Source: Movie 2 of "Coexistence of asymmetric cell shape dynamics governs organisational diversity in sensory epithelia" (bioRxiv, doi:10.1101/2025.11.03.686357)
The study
The authors compare how mechanosensory hair cells and the supporting cells between them are arranged in inner ear epithelia of chick, mouse and zebrafish, and ask how cell shape, junctional adhesion and contractility relate to that arrangement during development.

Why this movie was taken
It is the drug-treated counterpart of a control movie (Movie 1). A basilar papilla (the chick auditory epithelium) from an embryonic day 10 chick was held in a collagen droplet, stained with SiR-actin (50 nM, 30 min), and imaged in 10 µM Y-27632, a Rho-kinase inhibitor used to lower non-muscle myosin activity. Single greyscale channel: SiR-actin labels F-actin, outlining cell boundaries and marking the stereociliary bundles by which hair cells are recognised. 60× oil objective; one image every 5 min for 5 h is stated, but the file has about 140 frames, so the true interval or duration is unsure. No clock or scale bar is visible in the frames shown.

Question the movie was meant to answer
How do the apical shapes of hair cells and supporting cells behave over time when Rho-kinase is inhibited?

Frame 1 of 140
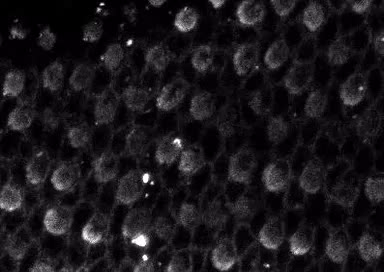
This is the chick auditory epithelium at embryonic day 10, a mosaic in which supporting cells surround and separate the mechanosensory hair cells. Each hair cell carries an actin-filled stereociliary bundle on its apex. SiR-actin shows these as round to oval, finely stippled caps, consistent with young stereocilia spread over much of the surface. Many caps are brightest along the same side, perhaps reflecting shared bundle polarity, though tilt of the tissue could contribute. The supporting cells lack bundles and appear as dark apices outlined by faint junctional F-actin.

In epithelia generally, Rho-kinase promotes myosin light chain phosphorylation, so non-muscle myosin II pulls on the actin belts at the junctions. Cell outlines then reflect a balance between that tension, adhesion and the resistance of neighbouring cells. Y-27632 should weaken the contractile side, testing whether apical shapes and their changes depend on it.

At this point the mosaic is intact: most hair cells stand apart, with dark supporting cell apices between them, although one central pair lies very close together. Supporting cell outlines look angular to elongated where they can be traced. With no pre-drug frame, none of this can yet be credited to the inhibitor. The few intense clumps may be cell remnants or actin aggregates.

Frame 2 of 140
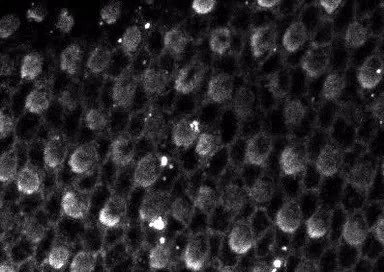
The epithelium keeps its arrangement over this interval. Hair cells and supporting cells move together by about the same distance and in the same direction, and I can find no neighbour exchange. Such uniform movement is most simply explained by drift of the explant or stage. Active remodelling would instead move cells relative to one another.

The close central hair cell pair stays together, and the other hair cells I can follow keep their spacing and rounded to oval apices. The bright clumps travel with the tissue, so they are probably attached to it or lodged at its surface.

Many hair cell caps and some supporting cell borders are slightly brighter, but a small focus change could do this, so it is not evidence of actin assembly. Rho-kinase inhibition can lower myosin activity within minutes in other cells, but the time since drug addition is unknown here. One interval therefore cannot separate stable shapes from slow changes.

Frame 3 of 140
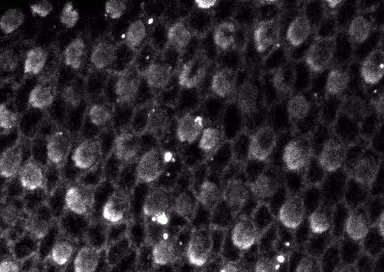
The epithelium still holds its arrangement: hair cells and supporting cells again shift together in nearly the same direction as before, so explant or stage drift remains the simplest reading. I find no neighbour exchange, and the close hair cell pair neither merges nor separates. Traceable supporting cell apices stay angular to elongated, with no clear rounding or expansion. Either Rho-kinase inhibition had already changed the shapes before imaging, or any response is slower than one interval.

The hair cells also refine the polarity question. Strong F-actin crescents persist on the same side of several apices, while a neighbouring hair cell keeps an evenly stippled cap. Uniform tissue tilt alone therefore explains the asymmetry poorly. Probably hair cells differ in how far their bundles have organised, or in the height and curvature of their apices. The stippling, consistent with individual young stereocilia, is sharper in some caps, but slight refocusing could account for that without new actin assembly.

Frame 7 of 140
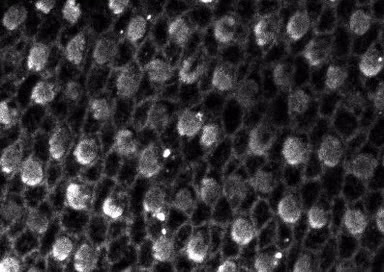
The supporting cells still form a continuous network between the hair cells, with no neighbour exchange, no loss of cells and no clear rounding or collapse. Their junctional F-actin is easier to trace, outlining angular and elongated polygons. Because this gain is widespread and small, slight refocusing onto the junctions explains it better than actin recruitment. The borders stay continuous, so if the drug has already lowered myosin activity, adhesion and remaining junctional actin are enough to hold the mosaic together.

Movement is no longer quite uniform: hair cells on opposite sides of the field drift slightly toward one another, while local neighbours stay in place. This small strain probably reflects the explant settling or tilting in collagen; a mechanical response to the drug is possible but unproven.

Several bundles cover only part of the hair cell apex, with a faint outline beyond the crescent. My earlier descriptions of apical shape relied too much on the caps; the junctional outline is the better measure.

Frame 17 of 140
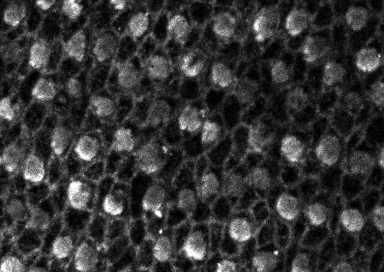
The supporting cells still keep every hair cell I can follow in its place, including the close central pair, with no clear neighbour exchange. What changes gradually is the hair cell apices. One large hair cell beside the central clump goes from a tall oval to a broader, rounder cap, while its upper-left neighbour's cap becomes compact and angular. With Rho-kinase inhibited, weaker junctional tension could let an apex relax outward and round up, but the two neighbours change differently, and this is cap shape rather than a measured junctional outline.

Several bright clumps, including the one beside the large cell, fade while many supporting cell borders become clearer. Clumps on the surface would dim this way if focus moved down toward the junctions, which would also alter the apparent caps; actin breakdown or bleaching is possible too. The two sides of the field still draw slightly together. The mosaic is therefore stable so far, with local rounding a possible drug response.

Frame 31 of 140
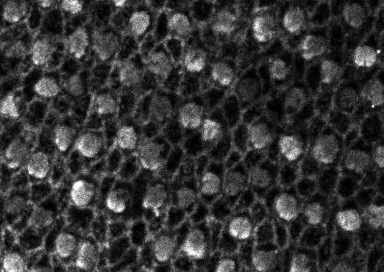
Individual hair cell apices keep reshaping inside a mosaic that holds together, but not all in one direction. Left of centre, one hair cell goes gradually from a tall, flat-topped cap to a nearly circular one, and a lobed neighbour smooths and rounds. Others stay oval, and the large hair cell I described as rounding now looks narrower and taller again, so that change was reversible and poor evidence for lasting relaxation.

Lower junctional tension under Rho-kinase inhibition could let some apices round up, while pressure from neighbours and residual myosin activity keep others angular; this is a guess without the control. A cap near the upper centre also loses its notch and becomes more evenly filled, through either stereocilia rearrangement or a changed optical section.

Supporting cells still separate most hair cells by continuous junctional actin, and the close pair remains distinct. I find no clear neighbour exchange, so shape change so far occurs without visible rearrangement.

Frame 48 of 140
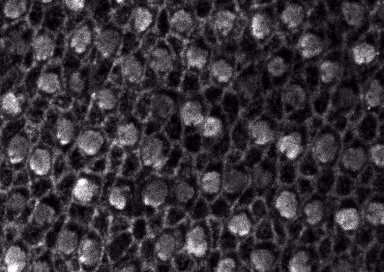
The supporting cells keep the hair cells separated at their junctions, and I can follow no neighbour exchange or cell loss, so the mosaic persists while the hair cell surfaces keep changing subtly. The two caps of the close central pair still almost touch, with their spacing unchanged, and they remain two distinct bundles. Near the lower edge, an elongated supporting cell wedged between two hair cells narrows by roughly a tenth, a hint that supporting cell apices also keep reshaping with Rho-kinase inhibited.

In the lower left, the brightest hair cell goes from a tall oval cap to a broader, slightly angular one, while its right-hand neighbour gradually loses the strong F-actin crescent along its lower edge. A dim hair cell below them gains a squarer cap. These opposing changes argue against uniform rounding; stereocilia rearrangement or a shifting optical section could produce them.

Many caps now sit inside a dark rim bounded by junctional actin, so the bundle covers less than the whole apex. The rounding I described at frame 31 was therefore cap shape and cannot show that junctions relaxed. Left-side cells still edge toward the rest, continuing the slow tissue strain.

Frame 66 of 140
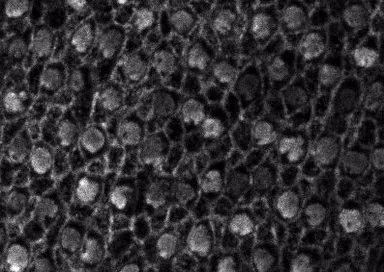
The hair cells and supporting cells keep their mosaic through a brief visit from outside the epithelium. An F-actin-rich process reaches in over the hair cells at the lower right, extends past one bundle to the next, then draws back as a wedge between two bright edge cables and is gone by this frame, the whole visit taking about ten frames. Its speed and edge cables suggest a protrusion of a migratory cell, perhaps fibroblast-like, on the epithelial surface; the covered hair cells reappear in place.

More hair cells now show a junctional outline around the cap, including the rounded cell left of centre and dim cells at the upper right. These outlines are mostly smooth ovals, whereas supporting cell apices remain angular, so the two cell types still differ with Rho-kinase inhibited. A deeper focal plane probably reveals the rims, so they do not prove apical expansion. Two dim hair cells right of centre are parted only by one thin bright line, so not every hair cell is clearly isolated by a supporting cell.

The notch in one bright bundle right of centre widens gradually, suggesting stereocilia rearrangement or tilt. The slow convergence of the two sides of the field has stopped. I find no clear neighbour exchange.

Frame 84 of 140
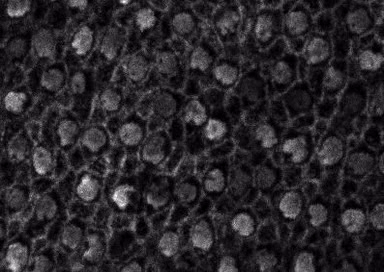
The hair cells go on reshaping within a stable mosaic: bundles change form while their neighbours stay put, with no clear neighbour exchange or cell loss. In the close central pair, the upper bundle becomes more lobed and notched, the lower one shows a dark central pit, and a narrow gap begins to open between them. The bundle right of centre keeps its notch, which now opens more to its side than below. These individual changes suggest rearranging or tilting stereocilia, although refocusing could contribute.

One dim hair cell at the right shows that the smooth oval outline is not universal: its junctional F-actin gradually resolves into a large, straight-sided polygon. Supporting cells still border it, so Rho-kinase inhibition has not made every hair cell apex round. Probably neighbour attachments and any remaining junctional tension hold its corners. Its changing visibility prevents me from calling this apical expansion. The supporting cell wedged between two hair cells near the lower edge narrows further, by about a fifth.

The tissue strain turns over: the two sides of the field now move apart by about 1% while the epithelium shortens by about 2% at right angles. Fainter supporting cell borders at the left fit focus or bleaching, and show no junction loss.

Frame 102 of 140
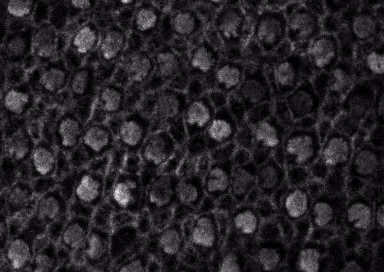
The hair cells increasingly show bundles indented on one side, while the supporting cells still hold the mosaic together without clear neighbour exchange. The notch in one lower-right bundle deepens gradually, and the one right of centre persists. In other work, a developing hair bundle starts as microvilli around a central kinocilium, which then moves to the edge of the apex [PMC12370195], so these gaps may mark where it sits; nothing here labels it. The notches do not all face the same way, and the upper bundle of the close pair becomes rounder again, keeping a smaller notch, so not every change is progressive maturation.

The epithelium also keeps deforming gently: right-side cells go on moving away from the left, by under 2% here, while upper-right and lower-right cells draw closer by a similar amount. Stretch along one axis with matching shortening along the other changes the sheet's shape more than its area. Intact junctions apparently accommodate this strain. Explant movement is a likelier cause than a drug response. At the upper right, dimmer caps inside clearer oval rims probably reflect a section below the bundles, not apical expansion.

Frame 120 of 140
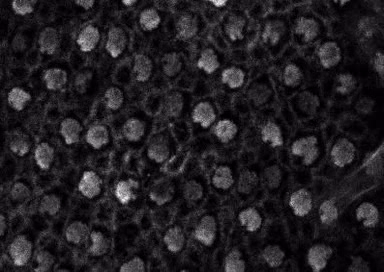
The epithelium is visited again by a migratory process on its surface, and the hair cells beneath keep their places. The process probes from the right edge in bouts: a bright-edged tip enters, a thin spike then reaches further in and shortens, and by now a broader, faintly filled sheet between two F-actin cables reaches the small lower-right hair cell. A separate F-actin-rich veil slides in over the bundles at the upper right. In other work, fibroblast fibres along the cell edge depend mainly on myosin light chain kinase, and central stress fibres on Rho-kinase [PMC5694213]; that could explain edge cables surviving the inhibitor here, although the cell is unidentified.

More hair cells now show sharply indented bundles, including several at the upper right, and the notch right of centre is deeper. The small hair cell's notch comes and goes, and looks filled as the sheet arrives, so the sheet may be veiling it. Bundles sharpen as junctions fade, so focus has probably risen toward the stereocilia, exaggerating any real reorganisation. Supporting cell outlines are harder to judge, but hair cell spacing shows no clear neighbour exchange.

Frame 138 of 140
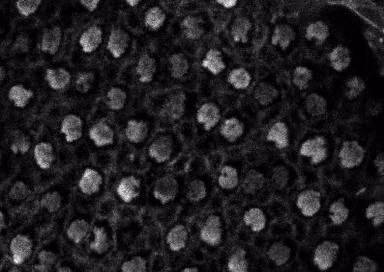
The migratory process probes the epithelium again and leaves it intact. Its sheet swings off the small lower-right hair cell, leaving one steep F-actin cable nearer the edge, re-extends over that cell, then disappears; a short actin-rich fibre seen there later may be a retraction remnant. A cable-edged protrusion then comes in at the upper-right corner, where a veil had already visited. Such fast extension and withdrawal fits actin-driven motility continuing despite Rho-kinase inhibition.

After the sheet leaves, the small hair cell's bundle is clearly notched again, which suggests that the sheet had veiled the notch. The bundle right of centre keeps its gap, and in one below the close pair a small dark pit near the edge sharpens, perhaps a kinocilium site. Right-side cells keep moving away from the left, now by nearly 3%, with local order intact and no clear neighbour exchange.

Supporting cell junctions fade widely as bundles sharpen, probably because focus lies higher. The darkened upper-right corner therefore does not show cell loss, and final apical shapes cannot be judged well.

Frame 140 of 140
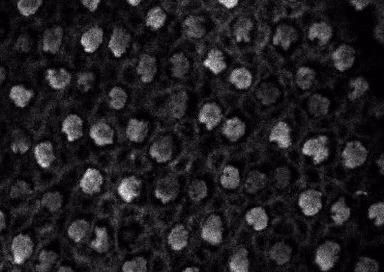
The migratory process leaves the epithelium again, and the hair cells it had masked are still there. Its cable-edged front draws back toward the upper-right corner and is gone within two frames, while one bundle emerges at the top edge and a dimmer one beside it. This supports my reading that the dark corner was covering or shading, not cell loss. The short actin-rich fibre farther down lengthens, then shortens and changes angle, so it may be the tip of a still-active process rather than the inert remnant I suggested.

The hair cells keep their notched bundles and their neighbours, and right-side cells edge slightly farther from the left. Over the whole movie, the mosaic survives Rho-kinase inhibition without clear neighbour exchange, while bundle outlines fluctuate. Whether junctional apices relaxed or rounded stays open: the supporting cell borders are too faint here, and answering it needs segmented junctions compared with the control.

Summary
Supporting cells surround most hair cells and separate their bundle-bearing apices, while junctional actin, adhesion and myosin tension together set apical outlines. With Rho-kinase inhibited, this mosaic persists through frame 140, with no clear neighbour exchange or hair cell loss among the cells I could follow. The control movie carries a clock of 5 min per frame; if the same interval holds here, 140 frames span about 11.6 h, longer than the stated 5 h.

Early on, rounded, stippled bundles cover much of each visible hair cell apex, and supporting cell borders become clearer by frame 7. By frame 48, dark rims separate many bundles from the junctions. Individual bundles change shape back and forth, and indented ones become common by frame 102. The tissue converges sideways by about 4% (frames 7–57), pauses, then from frame 66 spreads by about 8% while shortening about 6% at right angles. Migratory processes visit at frames 56–65 and repeatedly from about frame 106 to 139, leaving the underlying hair cells in place. Focus changes probably contribute to the sharper bundles and faded junctions.

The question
Partly. With Rho-kinase inhibited, hair cell apices stay mostly rounded or oval wherever junctional rims are visible (frames 66–102), although one is a straight-sided polygon by frame 84. Supporting cells stay angular to elongated but are not frozen: of 18 whose borders I could trace from frame 18 to 78, 11 shrank by 10% or more, three grew by more than 10% and four changed less. The typical loss, about a sixth, may be partly a sharper focus on borders. There is no general supporting cell expansion, unlike mouse cochlea under the myosin II inhibitor blebbistatin, where supporting cell areas grew relative to hair cells [PMC7550578]. The clearest fluctuations are still in the hair cell bundles, which cannot stand in for apical outlines. In the control, bundles are mostly open rings and borders are dim, so my tracing could not compare rates fairly. Without pre-drug frames or a junction marker, this movie cannot show whether the inhibitor changed apical shape or damped its fluctuations.

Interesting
1. Many hair cell bundles become notched or pitted (frames 102 and 140). The gaps may mark kinocilium sites during bundle reorganisation. I am moderately sure they are real, but unsure of their cause, since focus also changed and some reversed. Hollow, sometimes broken rings in the control suggest that gaps in bundle actin need no inhibitor. Z-stacks with a cilium marker, with and without drug, would test this.

2. The close hair cell pair starts with its bundles touching or nearly so, and their centres then move about a quarter farther apart by frame 140, with a clear gap from about frame 84. Overall tissue stretch explains little of this, so the bundles moved within their apices or the surface between them widened. I am confident of the separation, not its cause. Membrane and junction labels would show whether the hair cells ever shared a border.

3. Cable-edged processes extend and withdraw over the epithelium despite the inhibitor. They may belong to fibroblasts, whose edge fibres depend mainly on myosin light chain kinase, not Rho-kinase [PMC5694213]. I am fairly sure they are cellular, but unsure of their identity. Lineage markers, inhibitor washout and a phospho-myosin check would test this.

